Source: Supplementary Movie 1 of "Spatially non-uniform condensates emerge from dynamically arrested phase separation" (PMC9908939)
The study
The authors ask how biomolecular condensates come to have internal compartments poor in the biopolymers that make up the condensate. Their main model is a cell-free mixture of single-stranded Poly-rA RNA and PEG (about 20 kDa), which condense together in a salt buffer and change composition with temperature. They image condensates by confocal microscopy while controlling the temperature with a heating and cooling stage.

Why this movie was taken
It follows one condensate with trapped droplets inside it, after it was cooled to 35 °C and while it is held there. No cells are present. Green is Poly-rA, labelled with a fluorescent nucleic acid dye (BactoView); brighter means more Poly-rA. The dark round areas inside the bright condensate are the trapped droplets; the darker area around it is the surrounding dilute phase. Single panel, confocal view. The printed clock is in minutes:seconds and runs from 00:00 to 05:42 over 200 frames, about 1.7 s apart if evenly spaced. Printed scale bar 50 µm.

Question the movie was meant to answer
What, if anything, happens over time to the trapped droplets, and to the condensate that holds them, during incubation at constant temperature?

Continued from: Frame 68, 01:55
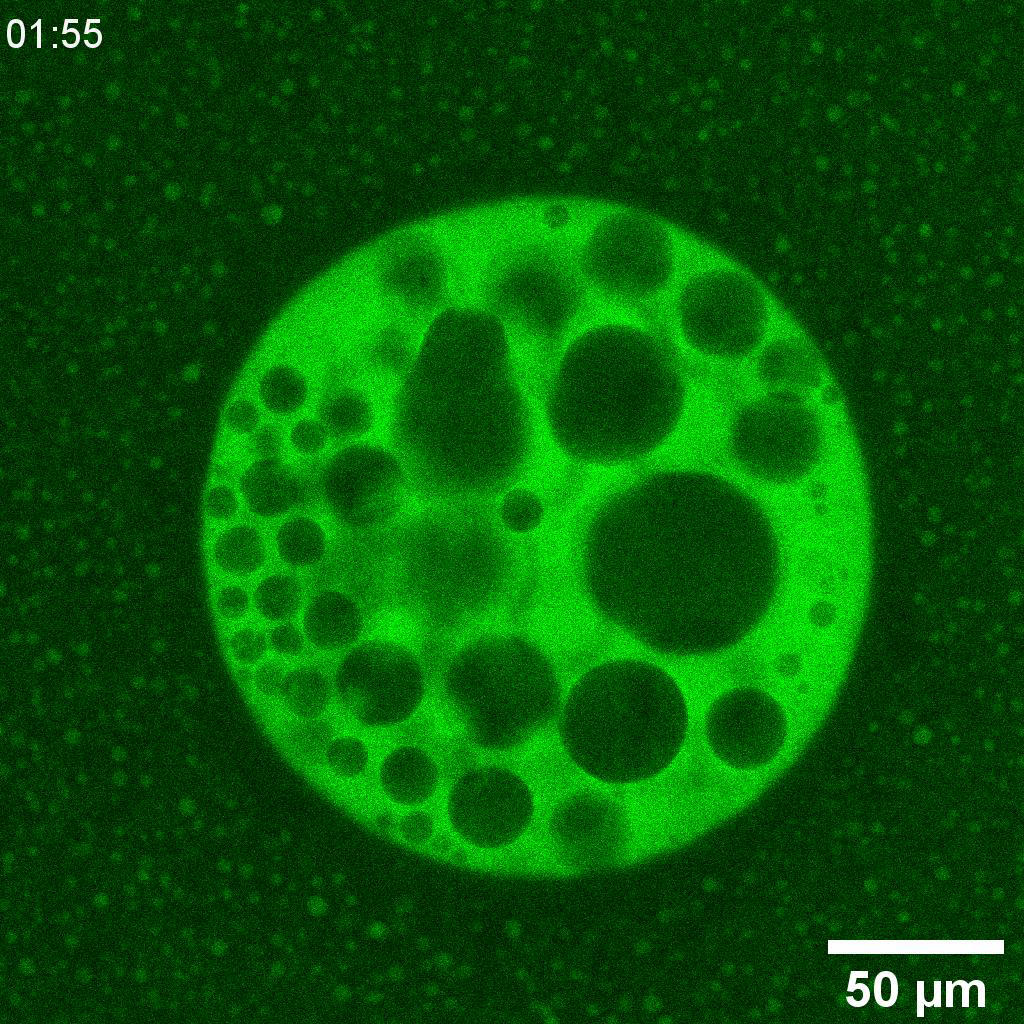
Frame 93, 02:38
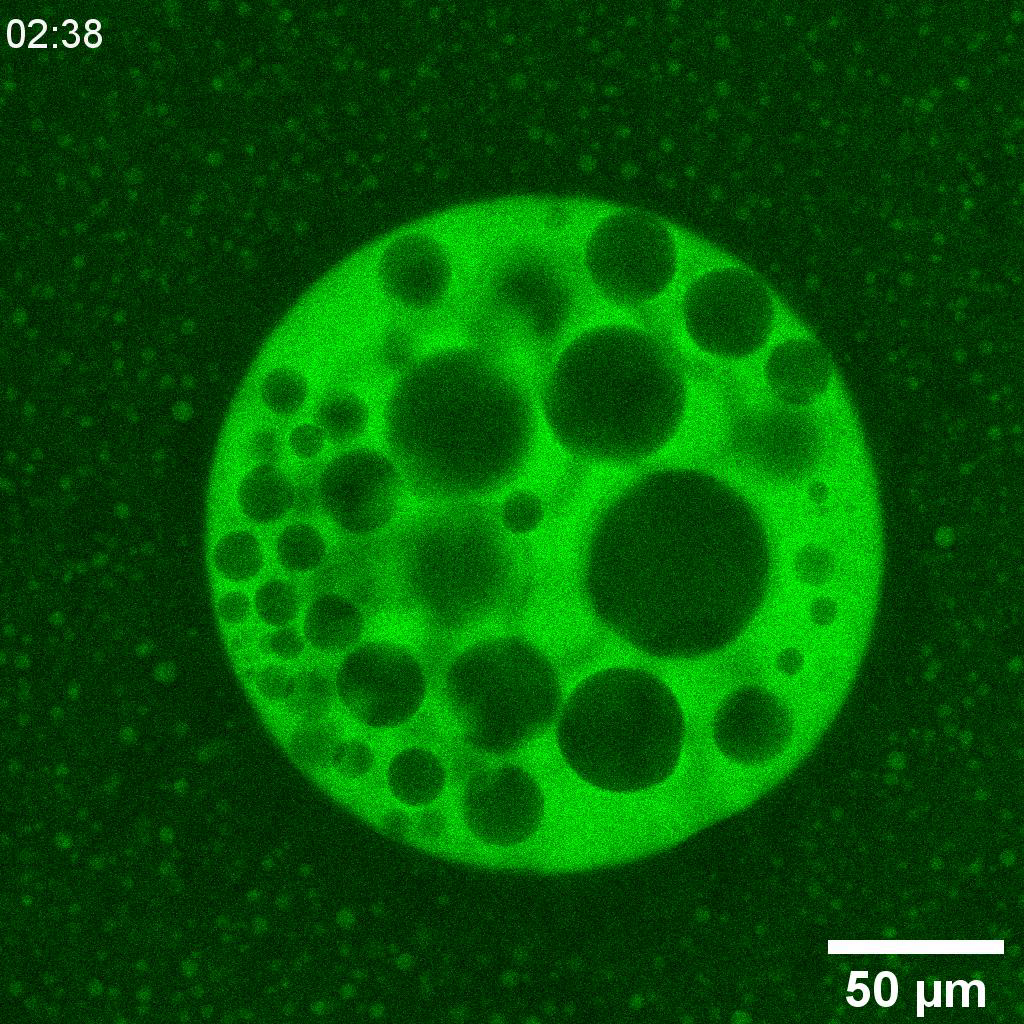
Coalescence between the large trapped droplets has slowed, and loss is now clearest at the condensate's margin. The pear-shaped pair was round, about 40 µm, by 02:02, and the largest droplet relaxed to about 53 µm. No new merger of large droplets is visible afterward. Close neighbours stay separated by thin Poly-rA-rich films, so film drainage and chance encounters, rather than relaxation after contact, probably limit the rate.

A droplet about 24 µm across at the lower margin sharpened, pressed against the edge by 02:24 and burst: at 02:27 it is a shrunken cavity open to the dilute phase, by 02:29 a dent, and soon after a smooth edge. Interfacial tension thus emptied it within about 3 s. Several of the outermost small droplets on the crowded flank also vanished, one at 02:12 leaving a small bay in the margin, so escape probably accounts for most of them.

At the lower-right margin, slightly flattened since about 02:09, a blurred droplet vanished at 02:38 as the edge beside it dented more deeply, probably a rupture just above or below the plane. Droplets near the upper margin sharpened while some lower ones blurred, consistent with slow tilting. The condensate's size barely changed.

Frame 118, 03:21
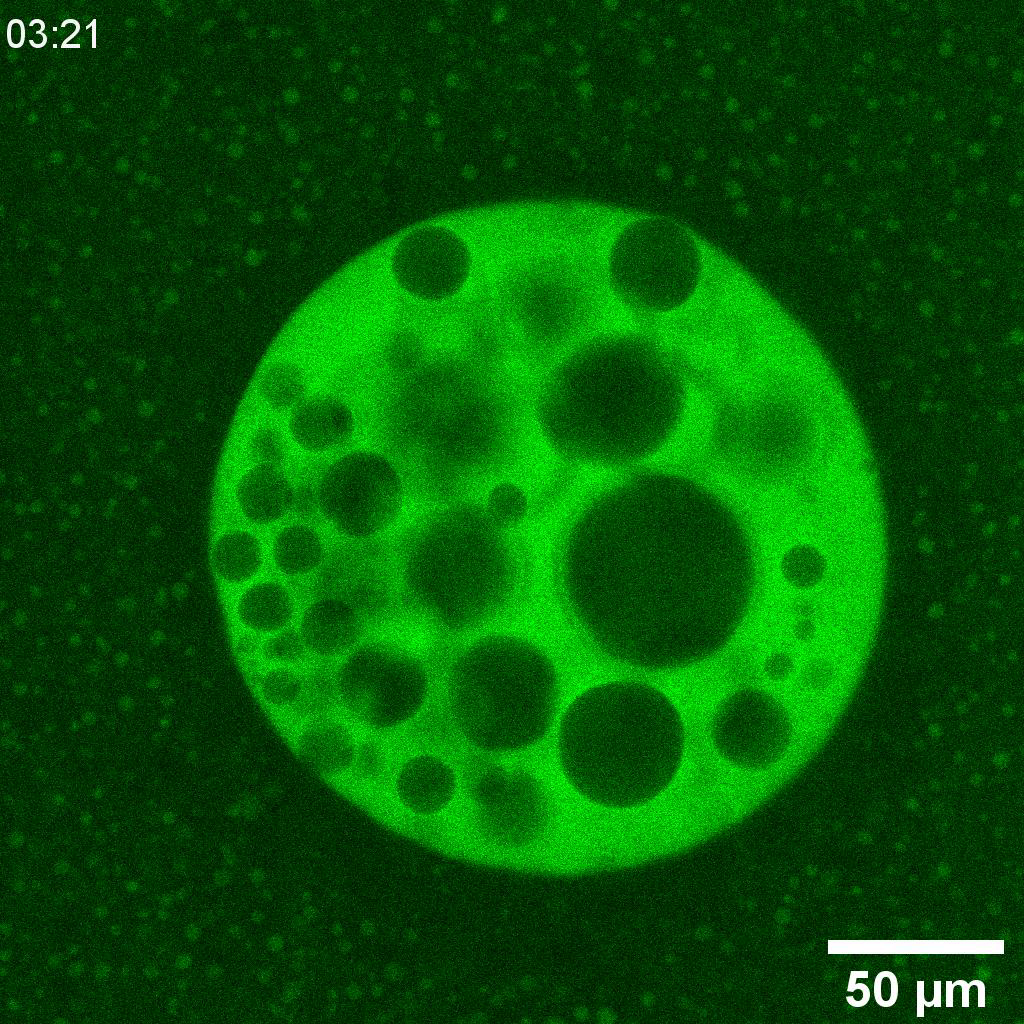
The condensate stayed nearly quiet, with occasional marginal losses, until a burst of activity after 03:14. Of three droplets lined up beneath the upper-right margin, the smallest (about 19 µm) was closed at 03:03 and had become a dent in the edge by 03:05. Its 26 µm neighbour, pressed against a very thin film at 03:14, was a flask-shaped cavity wide open to the dilute phase at 03:16 and only a shallow dent at 03:17. Both therefore fused with the surroundings, and interfacial tension flattened each cavity within seconds. Two droplets about 8 µm across also vanished at the lower margin of the crowd between 02:52 and 02:58, probably the same way.

After the 03:16 rupture, upper droplets shifted toward the vacated site, one large droplet became oval and another, about 40 µm, blurred out of plane, probably because collapse of the emptied cavity pulled the Poly-rA-rich liquid along. Within the small-droplet crowd, two adjacent pairs became single droplets at about the same time, consistent with fusion prompted by that flow.

The lower-right dent has smoothed. The condensate's size barely changed, as expected because the two larger escaped droplets hold only about 0.3% of its volume.

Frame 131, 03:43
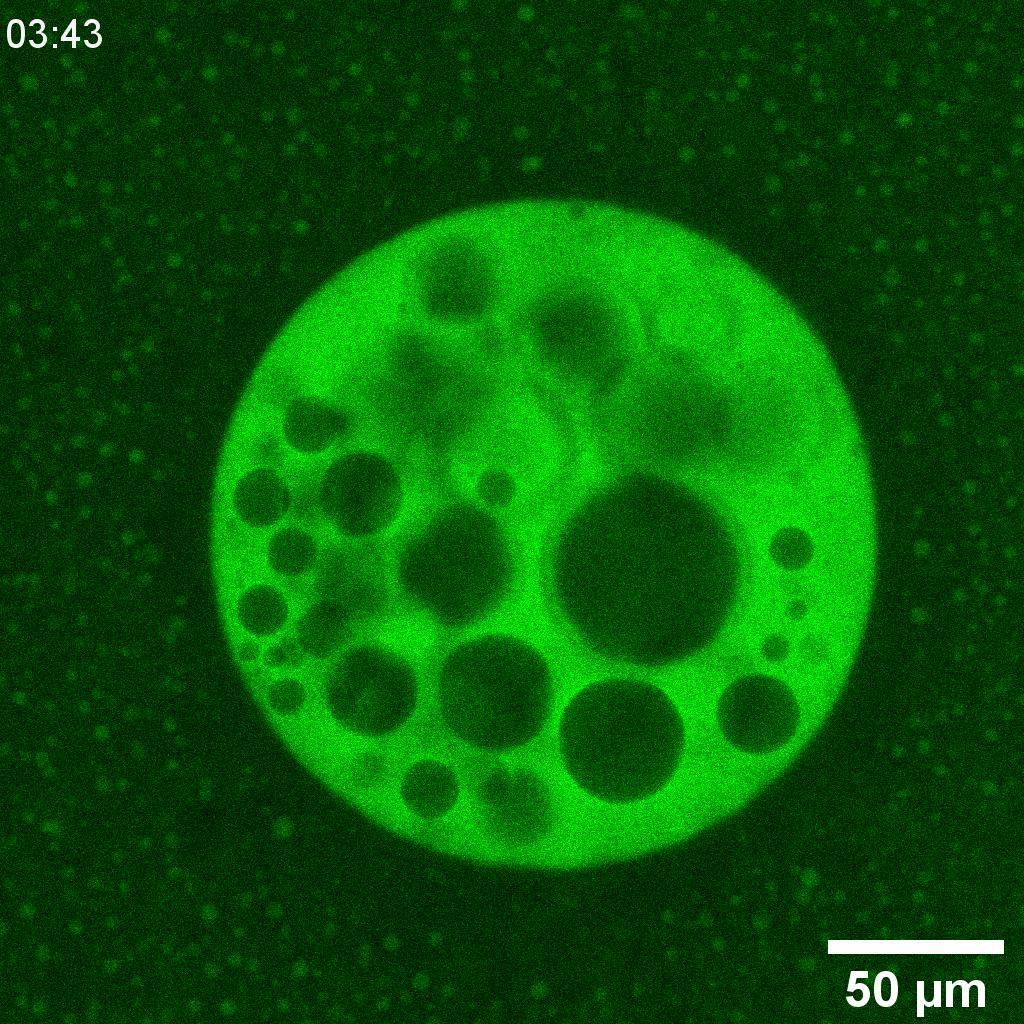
The condensate keeps losing RNA-poor liquid at its margin. The last of the three droplets beneath the upper-right edge, about 26 µm across, was intact at 03:21, open to the dilute phase as a deep notch at 03:22 and a shallow dent by 03:24, smoothed by 03:28. A third line of evidence for film rupture and surface-tension recoil thus comes from this row of droplets.

At 03:31 a droplet about 15 µm across on the lower margin of the small-droplet crowd also burst, leaving a notch that closed within about 2 s. A second, abrupt rearrangement accompanied it between 03:29 and 03:33: the roughly 40 µm oval droplet faded to a blurred shadow, the upper-left droplet lost focus, and several lower ones sharpened or widened slightly. The condensate probably tilted or flowed internally; the visible escape is small, so a hidden fusion or rupture may have contributed. Its outline narrowed 1–2% along its long direction but became rounder, with almost no loss of area, so this is relaxation of shape and not shrinkage.

On the crowded flank, the outermost droplet, about 14 µm across and touching the margin, vanished between 03:36 and 03:38 with slight denting and no enlarged neighbour, so it probably escaped. The largest droplet stayed near 53 µm.

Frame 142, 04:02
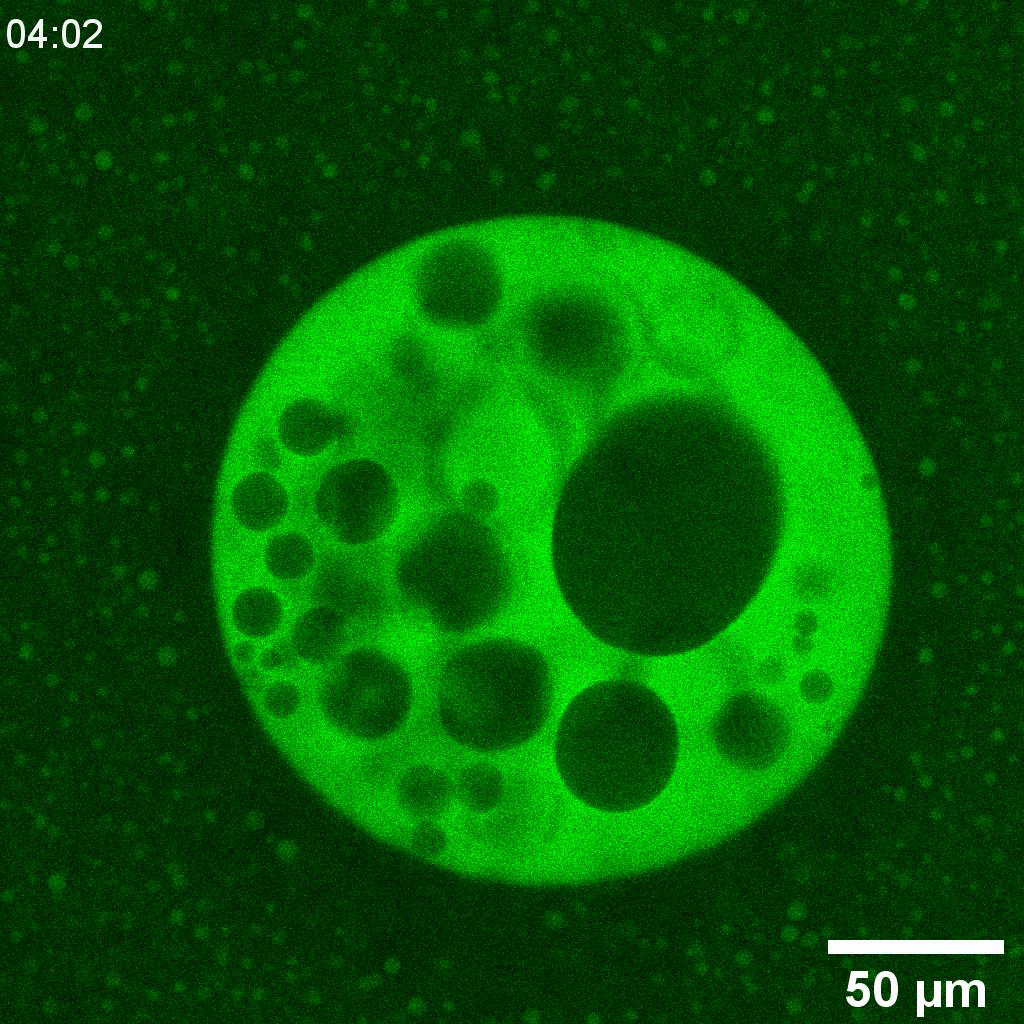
Coalescence has resumed at the largest scale yet: the largest trapped droplet fused with RNA-poor liquid that lay mostly outside the focal plane. A broad two-lobed shadow above it had become more compact by 03:53, perhaps because hidden droplets joined first. The big droplet itself barely changed until 03:55, but at 03:57 it met the shadow, by 03:59 it was an oval about 55 by 78 µm, and by 04:02 it had relaxed to about 63 by 75 µm. The apparent gain would need a partner of roughly 55 µm or more, larger than the blurred 40 µm droplet alone, although the old 53 µm outline may have missed the true equator.

The long wait followed by abrupt fusion supports film drainage as the slow step. Small droplets on the near flank shifted several µm away, and the 35 µm droplet below became slightly oval, while the distant crowd barely moved, as expected from local fusion-driven flow. Several droplets changed focus. The condensate widened about 2% and flattened beside the merger, suggesting deformation; no escape is visible.

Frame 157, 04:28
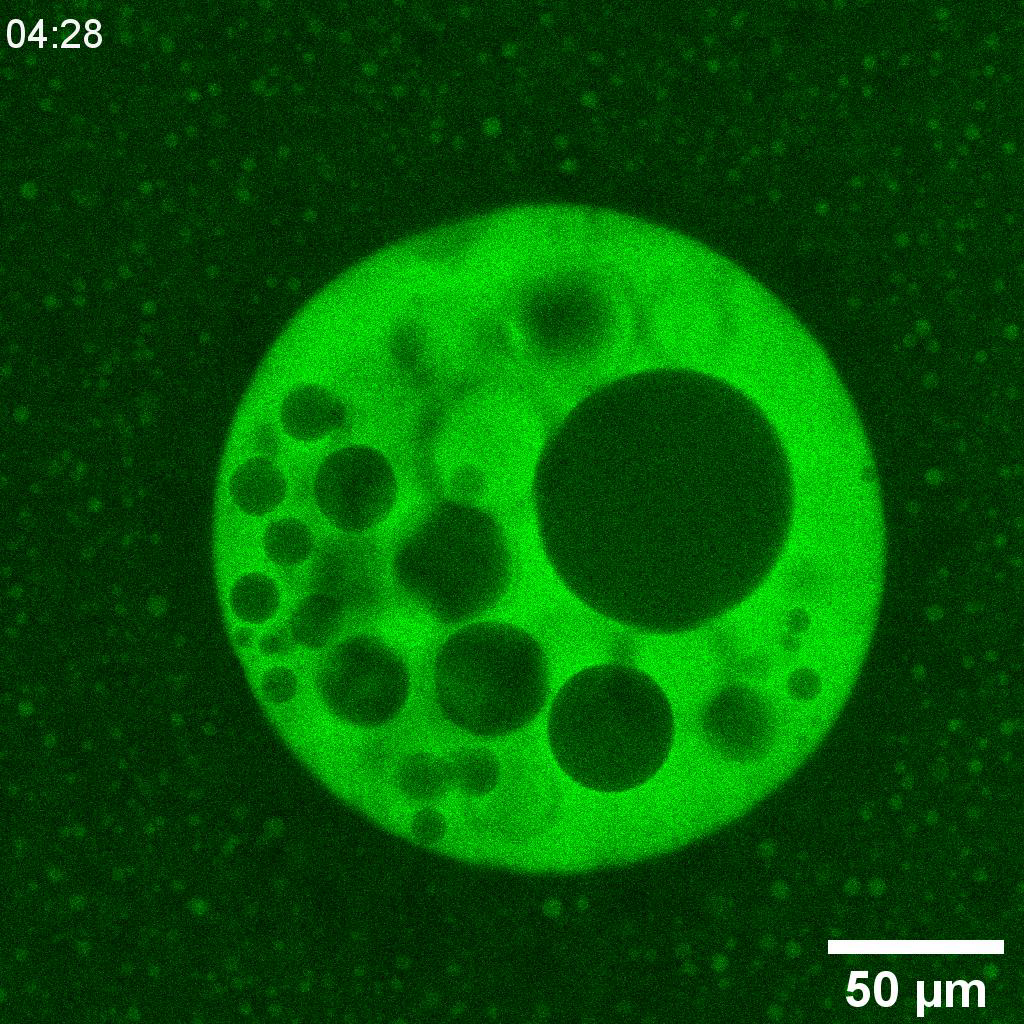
The largest trapped droplet finishes relaxing from its merger, and soon afterward the condensate expels another droplet. Interfacial tension drew the 63 by 75 µm oval nearly round, about 71 µm across, by 04:14 to 04:19. Its elongation decayed by about two thirds every 5 s, little slower than in smaller mergers, so visible rounding took 15 to 20 s. Its section then widened to about 73 µm between 04:22 and 04:28 with no visible partner, more likely a shift of the plane toward its equator than new liquid. If the old 53 µm outline was the true equator, the gain implies hidden RNA-poor liquid equal to a droplet of about 62 µm.

The droplet beneath the upper margin, about 25 µm, was still closed at 04:26. At 04:28 it is a shaded bay merging with the outside under a slightly flattened edge, which is the last stage of another outward rupture, and its neighbours did not visibly grow.

The condensate itself relaxed from about 193 by 189 µm to nearly circular, supporting the view that its earlier widening was fusion-driven deformation. The small-droplet crowd persists.

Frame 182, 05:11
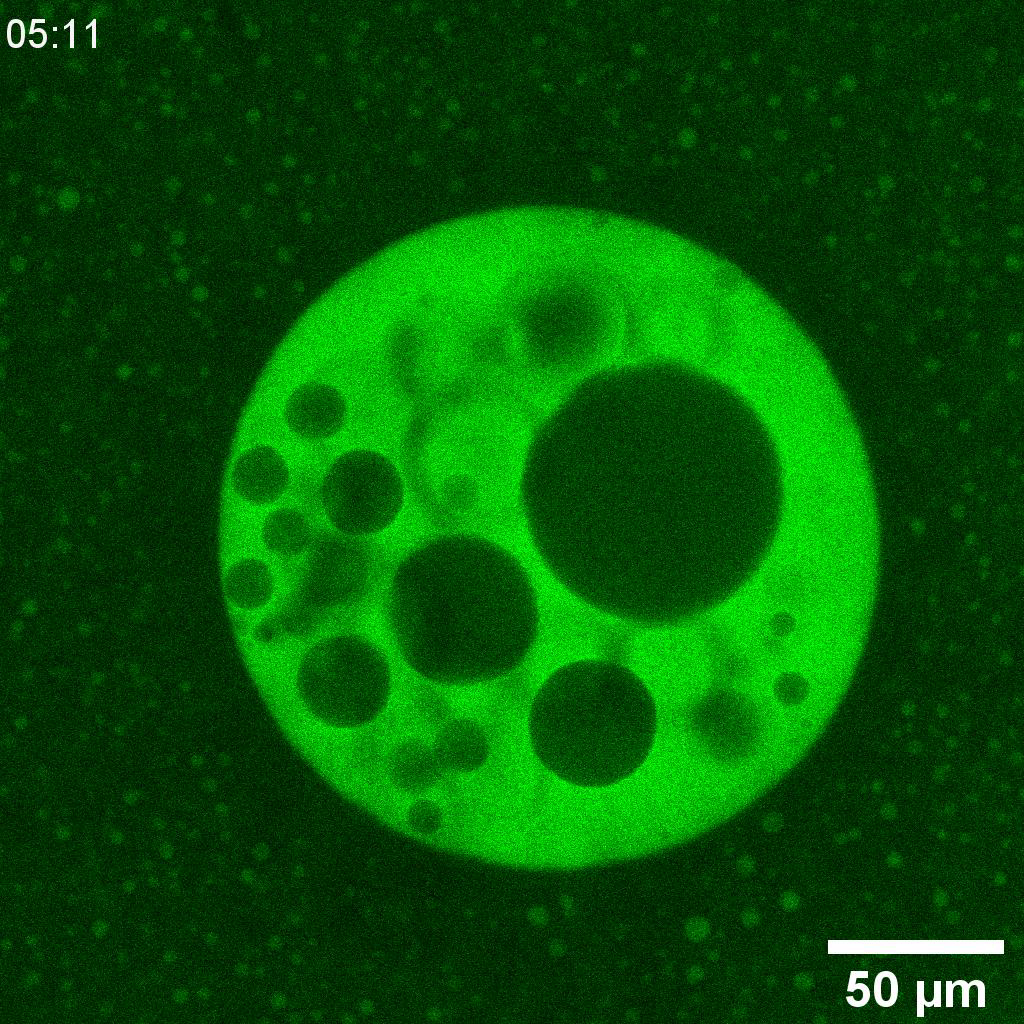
Coalescence continues between large trapped droplets, and again one merger accounts for most of the change. The central droplet (about 33 µm) and the one beneath it (about 32 µm) shared a waisted outline by 04:35, became oval by 04:42 and were nearly round by 04:48, ending near 42 µm. That is close to the 41 µm expected if their RNA-poor liquid was conserved. The paired small droplets below shifted up to about 8 µm toward the space vacated as the merger drew together, consistent with local flow of Poly-rA-rich liquid.

The system then quieted: the 42 µm droplet and the largest droplet, about 73 µm, stayed separate across a gap of about 7 µm, again pointing to film drainage as the slow step. On the crowded flank a droplet about 10 µm across, touching the margin at 05:06, was a small cavity open to the dilute phase at 05:07 and gone by 05:09. It therefore escaped outward and did not join its 26 µm neighbour.

The condensate's section shrank 1–2% in both directions, mostly after 04:48, far more than visible losses explain; hidden escape or a shifted plane remains possible.

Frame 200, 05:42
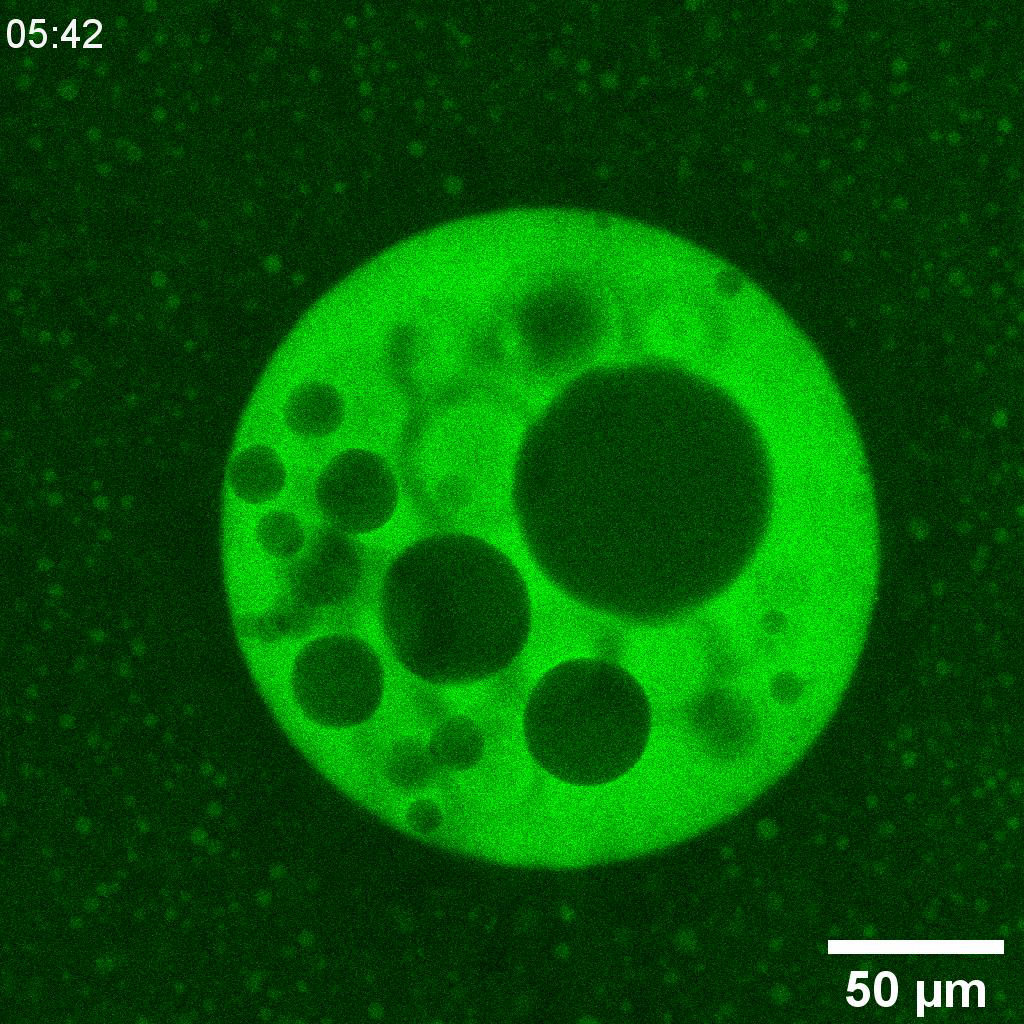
Coalescence paused while the condensate lost one more trapped droplet at its margin. A droplet about 14 µm across, pressed against the edge on the crowded flank, was still present at 05:37 and gone by 05:38. The margin there looks smooth and no neighbour visibly grew, so it probably burst into the dilute phase, though no opening was caught and fusion with blurred liquid beside it is possible.

The 42 and 73 µm droplets kept their diameters within about 1 µm, and the gap between them changed from about 7.3 to 6.6 µm, so the Poly-rA-rich liquid between them is draining very slowly if at all. Most trapped droplets, including these two, instead drifted together by 1 to 3 µm toward the crowded flank while the outline hardly moved. One small droplet near the upper-right margin sharpened, which suggests slow rolling or circulation.

Over the whole movie, fusion and escape account for the clear changes. An isolated droplet near the centre stayed close to 11 µm from 00:17 to past 03:00, and no isolated small droplet visibly shrank away, so Ostwald ripening appears minor on this timescale. The condensate ends still off equilibrium, with fewer, larger trapped droplets.

